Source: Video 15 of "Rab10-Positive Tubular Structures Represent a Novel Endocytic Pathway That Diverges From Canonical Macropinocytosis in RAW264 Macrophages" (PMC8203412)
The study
The authors film live RAW264 mouse macrophages carrying photoactivatable Rac1 (PA-Rac1), which blue light switches on and darkness switches off. Repeated ON-OFF cycles are used to drive macropinocytosis, the uptake of fluid through cell-surface cups, while tagged Rab10, a small GTPase of membrane traffic, is followed.

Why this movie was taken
It is part of the test of PI3K dependency. Green is mCitrine-Akt-PH, which binds PI(3,4,5)P3/PI(3,4)P2, the lipids made through class I PI3K; red is mCherry-Rab10. PA-Rac1 itself is not displayed. Panels, left to right: Akt-PH, Rab10, merge. Two sequences play one after the other, apparently of different cells: A, PA-Rac1 cycling without inhibitor; B, cycling with the PI3K inhibitor LY294002 (10 µM). Arrows are added by the authors. Fluorescence microscopy, played at ×80 speed; frame interval not stated and no clock seen in the frames supplied. Scale bar 10 µm.

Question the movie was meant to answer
Where and when do the Akt-PH and Rab10 signals appear on structures at the cell edge, and does either change when PI3K is inhibited?

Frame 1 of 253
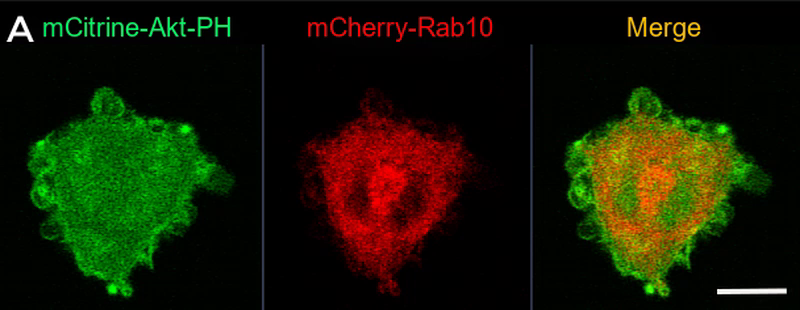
This RAW264 macrophage takes up fluid by macropinocytosis: Rac1-driven actin ruffles curve into cups that can seal into macropinosomes. In macrophages generally, class I PI3K makes PI(3,4,5)P3 in the cup membrane, which helps the cup close. Akt-PH reports that lipid and its product PI(3,4)P2, while tagged Rab10 shows where this traffic GTPase sits. Cycling PA-Rac1 on and off forces ruffles and cups to form and then relax. Comparing cycles with and without LY294002 asks whether Rab10 recruitment to these structures needs PI3K products.

In this uninhibited cell the surface is already active. Rounded folds and ring-like profiles, probably ruffles and cups cut in cross-section, stud the margin, and Akt-PH outlines them, with a few intense spots that suggest local phosphoinositide enrichment, although stacked membrane would also brighten them. The rest of the probe is diffuse in the cell body. Rab10 is mostly internal, concentrated in a central pool that is probably Golgi or recycling membranes. Two Rab10-poor areas flank it, likely nuclei or lobes of one, where Akt-PH remains. Rab10 is only faint on the marginal structures, so no strong recruitment is evident yet. A single frame cannot tell whether PA-Rac1 is on, or whether any ring has sealed.

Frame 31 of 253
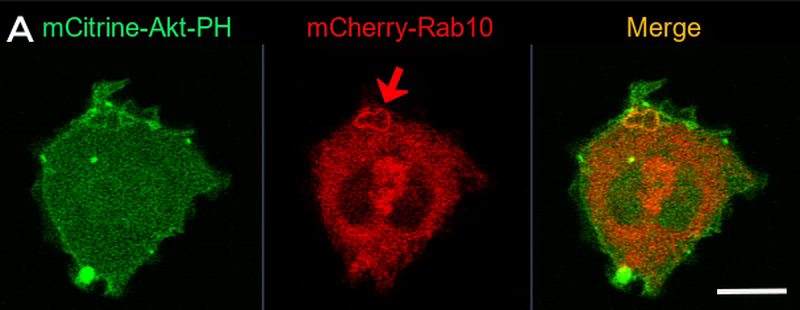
The macrophage margin calms as most ruffles and cups relax, while Rab10 collects on one cluster of cup-like membrane. The rounded folds around the cell give way to a smoother edge with a few thin projections, as expected if Rac1-driven actin assembly has fallen, probably because PA-Rac1 was switched off, although the light state is not shown.

At the upper edge, small rings carrying Akt-PH and faint Rab10 come and go, then crowd together into a lobed structure (arrow) that Rab10 now outlines clearly. Akt-PH is enriched on the same membrane, at roughly one and a half times its cytosolic level, so Rab10 and PI3K lipids overlap here, with Rab10 rising late, as the surrounding ruffles subside. This probably reflects delivery of Rab10 to cups or forming macropinosomes, but one optical section cannot show whether they are sealed.

The two signals do not scale together. A small ring on the right flank also carries both for a while, but the most intense Akt-PH patch, near the lower edge, holds only modest, patchy Rab10. PI3K lipid level alone therefore does not predict where Rab10 gathers, and dependence on PI3K remains untested.

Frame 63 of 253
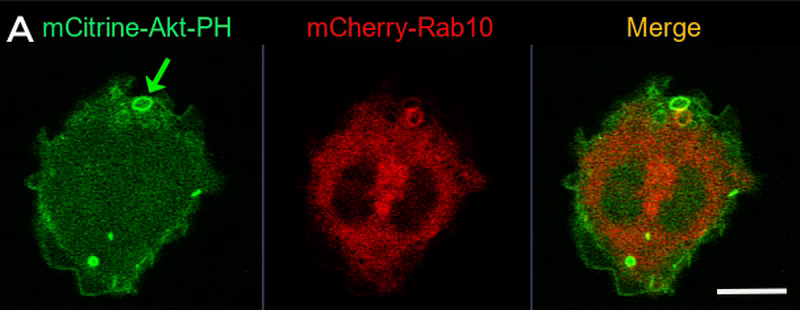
The macrophage goes through another round of ruffling, and its cups now show that Rab10 and PI3K lipids need not peak together on the same membrane. The arrowed Rab10 profile first rounds into one smooth ring with only moderate Akt-PH, then is lost from view within a frame or two. It may have collapsed, shed Rab10 or moved out of focus.

Broad folds then spread from the margin, consistent with renewed Rac1 activity, and Akt-PH concentrates where they crowd together at the upper edge. Small rings appear there in succession. Several carry clear Akt-PH first and Rab10 a little later: one near the top gains a bright Rab10 rim as its Akt-PH weakens, and another, outlined by both probes, becomes strongly Rab10-coated while its Akt-PH fades. PI3K lipid may thus come before Rab10 on these cups, although drift through focus could mimic part of this.

Beside that last ring, Akt-PH now strongly outlines a new compact oval (arrow), probably a closing cup or new macropinosome, with at most a thin Rab10 edge. The earlier intense lower patch persists as a compact body that excludes Rab10.

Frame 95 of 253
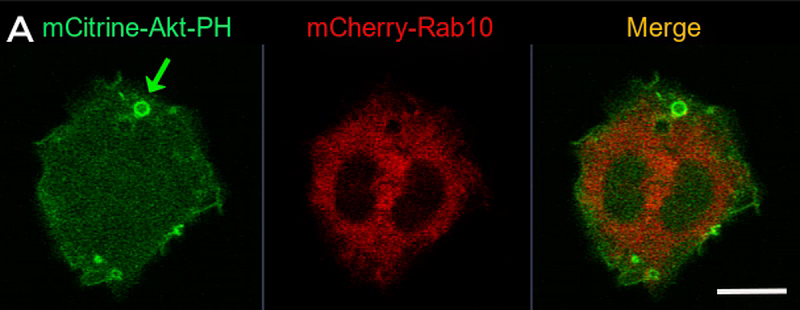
The macrophage goes through another ruffling round, and its cups gain and lose Rab10 in more than one order relative to PI3K lipid. At the lower edge a new cup fills with strong Akt-PH, then opens into a ring that carries some Rab10 as Akt-PH fades. On the right flank, Akt-PH folds give a small ring with overlapping Rab10, which soon disappears. Lipid turnover could release Akt-PH while Rab10 is delivered, though focus shifts could mimic part of this.

The arrowed compartment runs the other way. As it contracts from an oval into a small round ring with intense Akt-PH, a thin Rab10 rim coats it, then thins and is lost before the margin calms, while Akt-PH remains. Rab10 can therefore share membrane rich in PI3K lipid and leave before the lipid does; the compartment that remains is probably a sealed macropinosome. Its smaller Rab10-positive neighbour fades early, and a vacuole excluding Rab10 grows deeper in.

The lower compact body steadily shrinks and dims, as a shrinking macropinosome would. The margin then calms, probably with PA-Rac1 off.

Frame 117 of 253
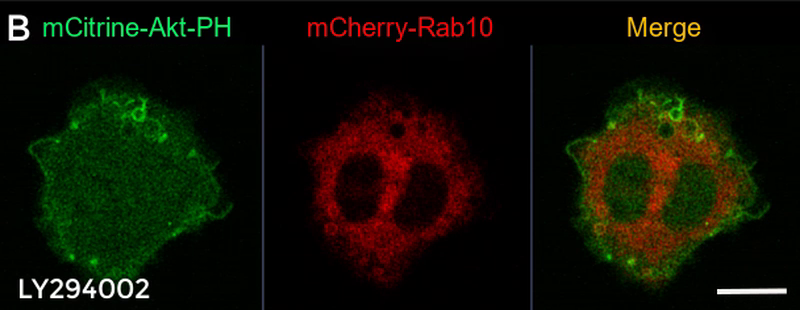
The macrophage completes another ruffling round, and its cups again lose PI3K lipid as Rab10 becomes clear. The LY294002 caption now appears, but the picture runs on without a break: the same two nuclei, vacuoles, folds and previously arrowed ring carry over. Since the inhibitor sequence is described as a different cell, this is most likely still the uninhibited cell with the caption changed early, and nothing here should be read as a drug effect.

On the left flank, a small ring starts with strong Akt-PH and slight Rab10 overlap. As broad folds extend from the margin, its Akt-PH fades, and a larger vacuole with a thin but distinct Rab10 rim lies in the same place, then narrows to a small Rab10 ring. If these are one compartment, this fits PI3K lipid leaving before Rab10 peaks, though drift through focus could contribute.

The previously arrowed ring still carries Akt-PH, now weaker, and no Rab10, as folded membrane abuts it. Beside it, small new vacuoles appear, outlined by Akt-PH with some Rab10.

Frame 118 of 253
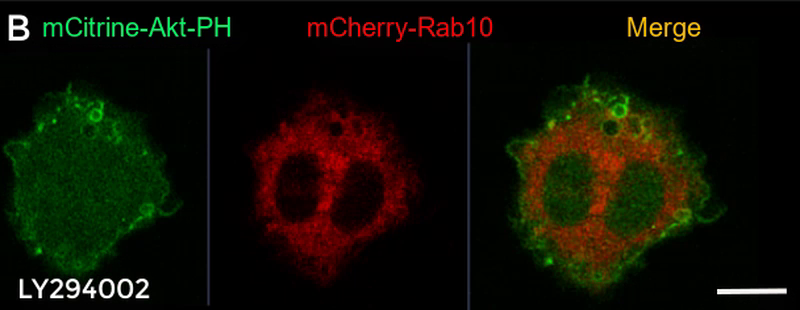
The macrophage still makes ruffles and holds PI3K lipid on its cups under the LY294002 caption, but it is recognisably the cell already followed without inhibitor, so this most likely says nothing about the drug. The nuclei, vacuoles and central Rab10 pool persist, and the view is beginning to shift and stretch, which suggests an edited transition; the cell's displacement is not migration.

Within the cell, ruffling continues. The ring once arrowed remains outlined by Akt-PH with little Rab10. Near the right flank a small Akt-PH ring, with perhaps slight Rab10 overlap, has appeared beside a surface fold, while the broad fold on the left flank has drawn in. Rab10 no longer clearly outlines the small ring on the lower left flank, in line with the short-lived Rab10 rings seen throughout this cell.

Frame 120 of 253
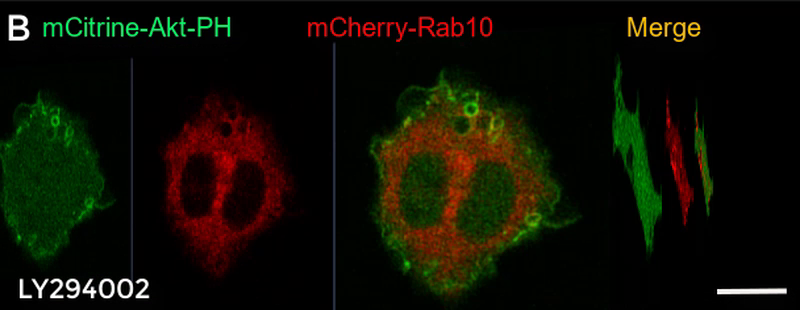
The macrophage described so far is most likely still the uninhibited cell of sequence A. The LY294002 label appears over it during a transition, while a second, strongly compressed set of three panels enters, probably the treated cell. The narrowing and displacement of the outgoing cell are not cell behaviour.

Within that cell, ruffling continues: a thin, rounded fold marked by Akt-PH balloons from the upper left margin while the left-flank fold draws in. The previously arrowed ring keeps its Akt-PH and little Rab10. Just deeper on its right, the paired small vacuoles sharpen their Akt-PH outline with possible Rab10 overlap, perhaps young macropinosomes or cups, though a focus shift could sharpen them. The incoming cell is too distorted to judge, so PI3K dependence remains untested.

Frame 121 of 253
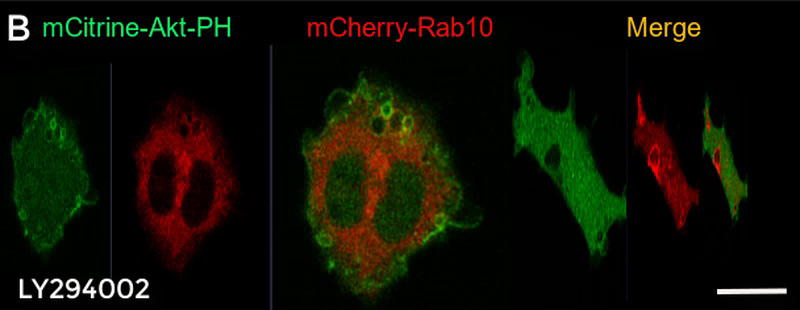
The second macrophage, probably the LY294002-treated one, carries Rab10 on a large compartment with no matching Akt-PH enrichment, the first sign here that Rab10 can sit on such membrane when PI3K lipid is low. Rab10 sharply outlines a rounded vacuole near one side of the cell body and is also concentrated in the projection at one tip. Akt-PH is diffuse through the cell, without the bright folds and rings of the untreated cell, as expected if PI3K inhibition leaves the probe in the cytosol. The vacuole lumen excludes both probes, unlike the earlier nuclei, which held Akt-PH, so it is probably a fluid-filled cup or macropinosome.

This does not show that Rab10 was recruited without PI3K: the compartment may predate the drug, or Akt-PH may already have left it, as seemed to happen in the untreated cell. The transition also stretches this cell, so its elongation is unreliable. The outgoing cell keeps its Akt-PH rings and flank folds.

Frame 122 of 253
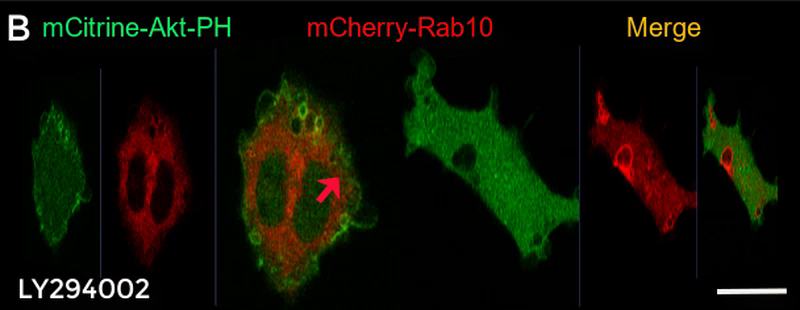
The probably LY294002-treated macrophage shows no resolvable change over this single step, but a less compressed view strengthens the reading that its Rab10-coated compartments lack matching PI3K lipid. Rab10 rims the large vacuole, while Akt-PH shows only an empty lumen with no brighter rim, so the probe there looks cytosolic. Rab10 also outlines a small ring near the opposite tip, where Akt-PH shows small voids and at most slight edge brightening. The Rab10-rich projection carries rounded profiles only modestly outlined by Akt-PH, so cup-like folds may still form when PI3K is inhibited.

These rings may be open cups, stalled by poor closure, or sealed macropinosomes. Without seeing one form, neither their age nor PI3K-independent recruitment can be settled. The outgoing untreated cell keeps its Akt-PH rings and folds, and its narrowing is still the transition. An arrow now overlies its flank, but no new Rab10 ring is clear there, so the arrow cannot yet be tied to either cell.

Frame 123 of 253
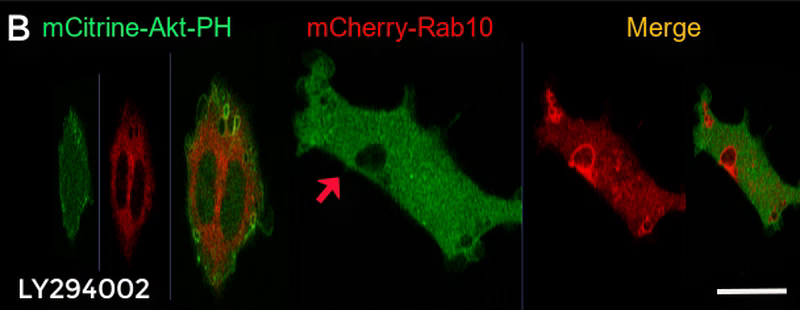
The probably LY294002-treated macrophage does not visibly change over this step. Its large vacuole stays close beneath the margin, rimmed by Rab10, while Akt-PH is diffuse around an empty lumen with no brighter edge. The smaller Rab10 ring near the opposite tip also persists around an Akt-PH void. The match between Rab10 rims and Akt-PH voids holds as the cell is shown less compressed, so these look like real fluid-filled compartments with little detectable PI3K lipid. The vacuole's wider outline comes from the transition, not swelling.

The arrow stays put while the cells slide beneath it. It now falls beside this vacuole in the Akt-PH view, but since the view is still moving it cannot yet be taken to mark it.

The vacuole's closeness to the surface fits a cup that has not sealed or a macropinosome, but this single plane cannot separate them, and its formation has not been seen.

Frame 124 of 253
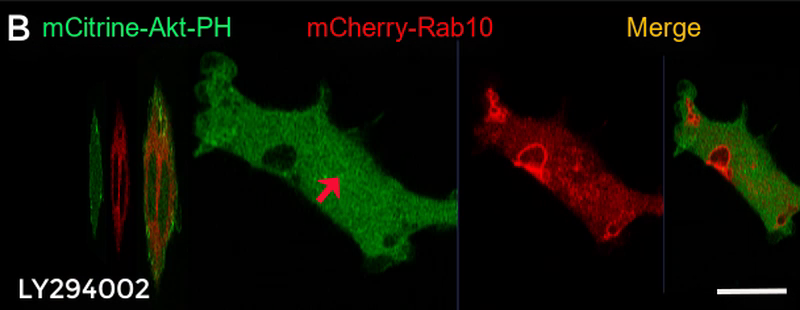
The probably LY294002-treated macrophage still holds Rab10 on its large vacuole without detectable enrichment of PI3K lipid. As the view is restretched, the Rab10 rim reads as a dome rather than a tall loop, with a thicker Rab10 band along the side facing the margin, while Akt-PH still shows only a dark lumen in diffuse probe. The change in outline is what undoing the compression would produce, so it need not be a cell event. The dome would fit a cup still continuous with the surface, or a macropinosome pressed against it.

Rounded folds at the Rab10-rich tip are outlined only modestly by Akt-PH, which supports some ruffling persisting with little PI3K lipid. The smaller Rab10 ring near the opposite tip also persists.

The arrow now falls over the cell body as the cell slides past it, so it marks no particular compartment yet. Recruitment has still not been seen.

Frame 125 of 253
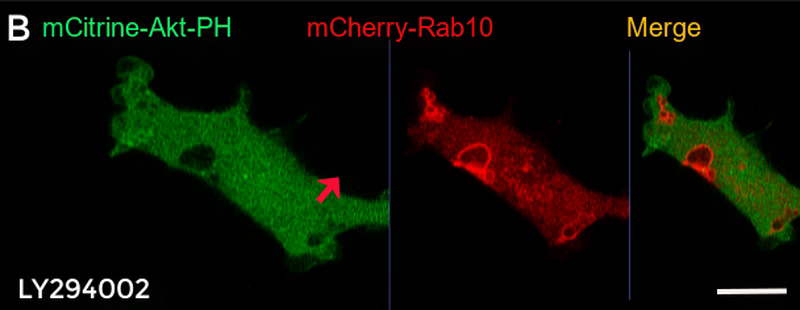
The LY294002-treated macrophage makes no clear new membrane movement over this step. It still carries Rab10 on large compartments while Akt-PH stays diffuse, as expected if little PI3K lipid is there to hold the probe on membrane. The cell's displacement is the end of the transition.

The large vacuole keeps its domed Rab10 rim and thicker margin-facing side, so that shape is probably real. A small Akt-PH void sits beside the vacuole where the Rab10 band thickens, so part of the band may be a second, smaller compartment rather than one cup wall.

At the ruffled tip, Rab10 forms a chain of small ring-like profiles inside the outer folds, which Akt-PH outlines with little Rab10. Rab10 may therefore favour cup or internal membrane over the ruffle edge. How these structures acquired Rab10 remains unseen, and the arrow still marks no identifiable compartment.

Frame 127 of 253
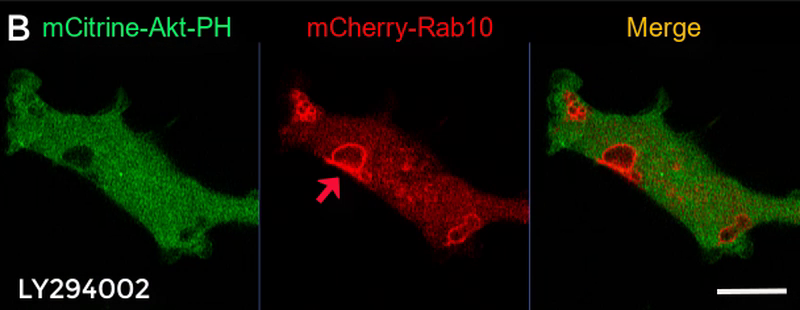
The LY294002-treated macrophage keeps remodelling Rab10-coated membrane while Akt-PH stays diffuse, so Rab10 can at least remain on this membrane without detectable PI3K lipid enrichment. Near the far end of the cell body, the small Rab10 ring with a faint tail becomes a longer, two-lobed outline around Akt-PH voids. This could be a tubular extension, two touching compartments, or a neighbour coming into focus. At the ruffled tip, the narrow chain of Rab10 profiles broadens into a cluster of small rings, more than the slight stretching of the view would explain. It probably reflects folding or crowding of cups or vesicles, though focus could contribute.

The large vacuole is essentially stable, and a small Rab10 ring now stands out beside its thick margin-facing band, supporting a second compartment there. With the view settled, the arrow points to this vacuole. Its initial Rab10 recruitment still has not been seen.

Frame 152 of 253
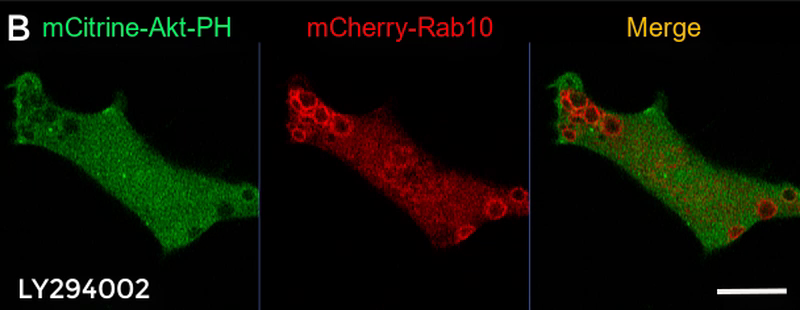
The LY294002-treated macrophage now appears to gain Rab10 on new compartments without clear PI3K lipid enrichment, the first view here of Rab10 building up rather than persisting. Behind the ruffled tip, a small Akt-PH void with a faint Rab10 edge grows about fourfold in area and becomes a bright Rab10 ring. Rings also appear in the opposite extension, where Rab10 rises on rims that start no brighter than the cell body. Around all of these Akt-PH stays below its cytosolic level. Rab10 recruitment therefore probably does not need high PI3K lipid. Neighbouring rings stay sharp throughout, so movement into focus is a weaker explanation.

The arrowed vacuole shrinks quickly beside a second ring, confirming two compartments, and then both vanish. In other macrophages given this inhibitor, cups round up but fall back into the surface unsealed (PMC8355319), which would fit. The untreated cell also lost a Rab10 ring abruptly, however, so disappearance alone does not show failed closure. The two-lobed compartment becomes one oval, by fusion or unfolding, then shrinks more slowly. Meanwhile the clustered tip rings enlarge and nearby marginal folds subside, so compartments persist as ruffling eases.

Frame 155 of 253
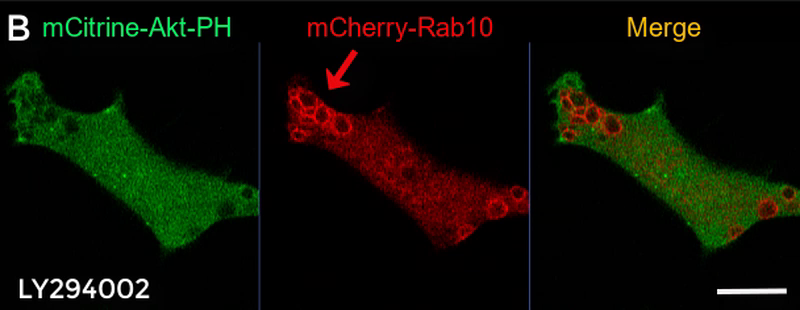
The LY294002-treated macrophage keeps its Rab10-coated compartments, and the clustered tip rings, now arrowed, still lack clear PI3K lipid enrichment: Akt-PH shows mainly voids with faint edges. For one frame every ring vanishes and both ends of the cell look thin and dim, then nearly the same arrangement returns. This is a misplaced frame from another moment of the sequence, not a collapse, a rebuilding or a change of focus.

Across that break, the compartment just behind the tip widens its lumen slightly and gains a cleaner Rab10 rim, while the lowest tip ring becomes smaller and less regular. The former two-lobed compartment near the opposite end fades further, continuing its loss. These are small continuations of changes already under way, and the gain behind the tip adds a little to the case that Rab10 can arrive without PI3K lipid enrichment.

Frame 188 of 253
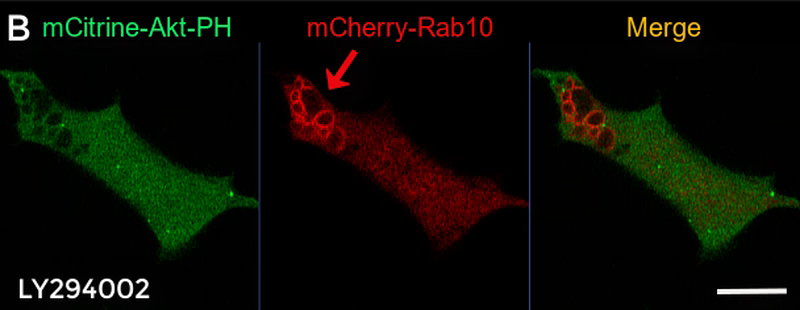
The LY294002-treated macrophage loses its Rab10 compartments one after another in the extension opposite the ruffled tip, while the tip cluster persists. The ring at the lower edge fades first, then its larger neighbour. The outermost ring grows brighter in Rab10 as it shrinks, becomes a patch without a lumen and disperses as the extension narrows. Behind the tip, the compartment that had gained Rab10 also shrinks and disappears. Shrinkage before Rab10 loss, with other rings still in view, favours collapse over defocus. Unsealed cups draining back to the surface would fit PI3K inhibition, but sealed compartments shrinking or emptying by another route are possible, and Rab10 rings were also short-lived in the untreated cell.

Meanwhile, a ruffle balloons beside this extension and draws back, outlined by Akt-PH with little Rab10, so protrusion continues under the inhibitor, as reported for macrophages given LY294002 (PMC8355319). Its Akt-PH outline may simply be thin membrane.

At the tip, rings shrink, enlarge and rearrange. Behind them, a new Akt-PH void first shows hazy Rab10, then a faint rim, while a deeper void has none. This again suggests Rab10 arriving without PI3K lipid enrichment, although refocusing remains possible.

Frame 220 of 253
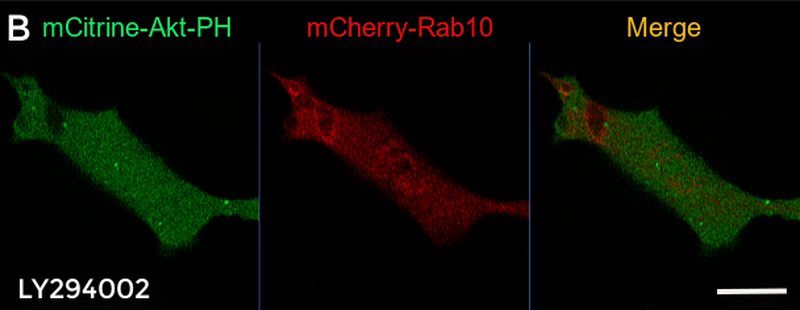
The LY294002-treated macrophage gives its clearest view yet of Rab10 building up without PI3K lipid enrichment, then loses most of its remaining coated compartments. The void behind the tip cluster goes from a hazy Rab10 edge to a sharp ring, while Akt-PH shows only a dark lumen. Neighbouring rings were already sharp and stay so, making refocusing a weaker explanation.

Loss follows quickly. That compartment and its neighbours shrink and vanish first; the tip rings then dwindle to one small ring. Shrinkage before loss would fit unsealed cups draining back to the surface, though shrinking sealed macropinosomes are not excluded.

As the rear rings go, renewed ruffling raises a rounded fold, outlined by Akt-PH with little Rab10, which then draws in. The largest lumen of the cluster, lying just inside the bright small rings, stays in view throughout. It extends deeper as those rings go, rounds, then narrows, and its Rab10 rim fades from clear to faint. Some of that brightness may have belonged to the crowded neighbours, but this compartment seems to shed Rab10 while still open, unlike the rings that shrank fully coated.

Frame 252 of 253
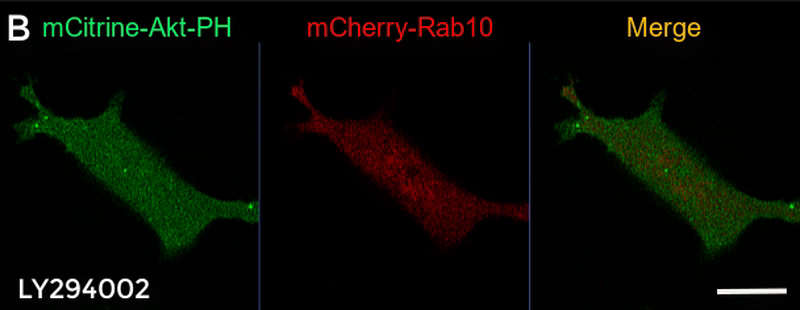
The LY294002-treated macrophage empties its last visible compartments and draws in the ruffled end, leaving no Rab10-coated ring. The large, faintly coated void shrinks quickly and disappears, as does the rounded space at the nearby margin, and the last tip ring loses its lumen at about the same time. The end then narrows more slowly into thin, branched processes. Rab10 stays modestly enriched at one process's tip, but without a lumen. Joint emptying and narrowing fits open cups draining as Rac1-driven ruffling falls, probably with PA-Rac1 off, though sealed macropinosomes shrinking or leaving the plane remain possible.

Akt-PH stays diffuse, apart from small puncta that show no matching Rab10 and could be probe clusters. A faint Akt-PH fold beside the flank comes and goes, and a thin projection lengthens, so the surface stays active.

Overall, Rab10 appears able to gather on cup-like membrane without detectable PI3K lipid enrichment, but these compartments do not last. The untreated cell lost Rab10 rings too, so their loss need not reflect the inhibitor, and attributing it to failed closure remains an inference, since no opening was resolved.

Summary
RAW264 macrophages take up fluid when Rac1 drives surface ruffles to curve into cups, which either seal as macropinosomes or fall back. In macrophages, PI3K lipids are needed for sealing but not for ruffling (PMC8355319). No clock is shown, so times are frame numbers; about half the frames repeat the one before.

In the uninhibited cell (frames 1 to about 124, with the LY294002 label appearing early, at frame 116), ruffling rose and fell repeatedly, probably following PA-Rac1, whose light state is not shown. Akt-PH marked folds and many rings. Rab10 outlined fewer rings, most clearly at frames 31-37, often as Akt-PH was weakening. One intensely Akt-PH-positive compartment carried a thin Rab10 rim (about frames 67-81), lost it, and kept its lipid signal. Frames 117-125 are an edited transition between cells.

The LY294002-treated cell carried large Rab10-rimmed compartments around Akt-PH voids. New rings gained Rab10 by frame 152, and another sharpened at frames 188-200. Rings shrank and disappeared at different times, and none remained at frame 252. This may reflect unsealed cups draining, although no opening was resolved. Ruffles still formed under the inhibitor. Frame 154 is a misplaced late frame, not an event.

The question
The movie answers partly. Without inhibitor, Akt-PH appears on ruffles, cups and rings at the margin (frames 1, 63, 95). Rab10 appears on some of these rings, overlapping Akt-PH partly and usually peaking later (frames 24-37, 45-64, 99-117), though on one compartment it left first. With LY294002, strongly bright Akt-PH membrane falls from about 3-8% of the cell area in the untreated cell (frames 10-115) to under 1%. Yet Rab10 still rims large compartments, where Akt-PH is about 0.7-0.8 of its cytosolic level, against about 1.4-1.5 on the untreated Rab10 ring of frames 31-37. Nearby lumens lower the treated values somewhat. Gains before frames 152 and 200 suggest that Rab10 can arrive without detectable PI3K lipid enrichment.

The limits are one cell per condition, no view of the treated cell before the drug, possible focus shifts, and incomplete inhibition below the probe's detection. LY294002 also has other targets. Sealing was not measured.

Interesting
1. In the uninhibited cell, several rings went from Akt-PH to Rab10, while the intensely lipid-rich compartment carried Rab10 only briefly and outlasted it. This could mean successive stages, or two fates: a short-lived Rab10 compartment and a longer-lived macropinosome. A companion movie shows Rab10 compartments separate from Rab5a-positive macropinosomes, which favours two fates. The mismatch is fairly sure, but its cause is not. Following single rings in three dimensions from birth to loss would distinguish them.

2. Rab10 rings looked larger, sharper, more numerous and longer lasting in the treated cell (frames 128-208) than in the uninhibited one. PI3K activity might limit Rab10 on cups or speed its release. Confidence is low, because cell shape and expression differ. Filming the same cells before, during and after washout of a more selective inhibitor, with many cells scored, would test it.

3. Treated-cell compartments often shrank while still Rab10-coated (frames 128-208), and Rab10 stayed sparse on ruffle folds. Collapse of unsealed cups under this inhibitor is documented (PMC8355319), but Rab10 rings also vanished in the untreated cell (about frame 39) and in a companion movie without inhibitor, so their short life may be normal for this compartment. Selectivity is moderately sure; drainage is only plausible. Fluid dextran washout or a membrane-impermeant quencher would show whether the lumens stay open.

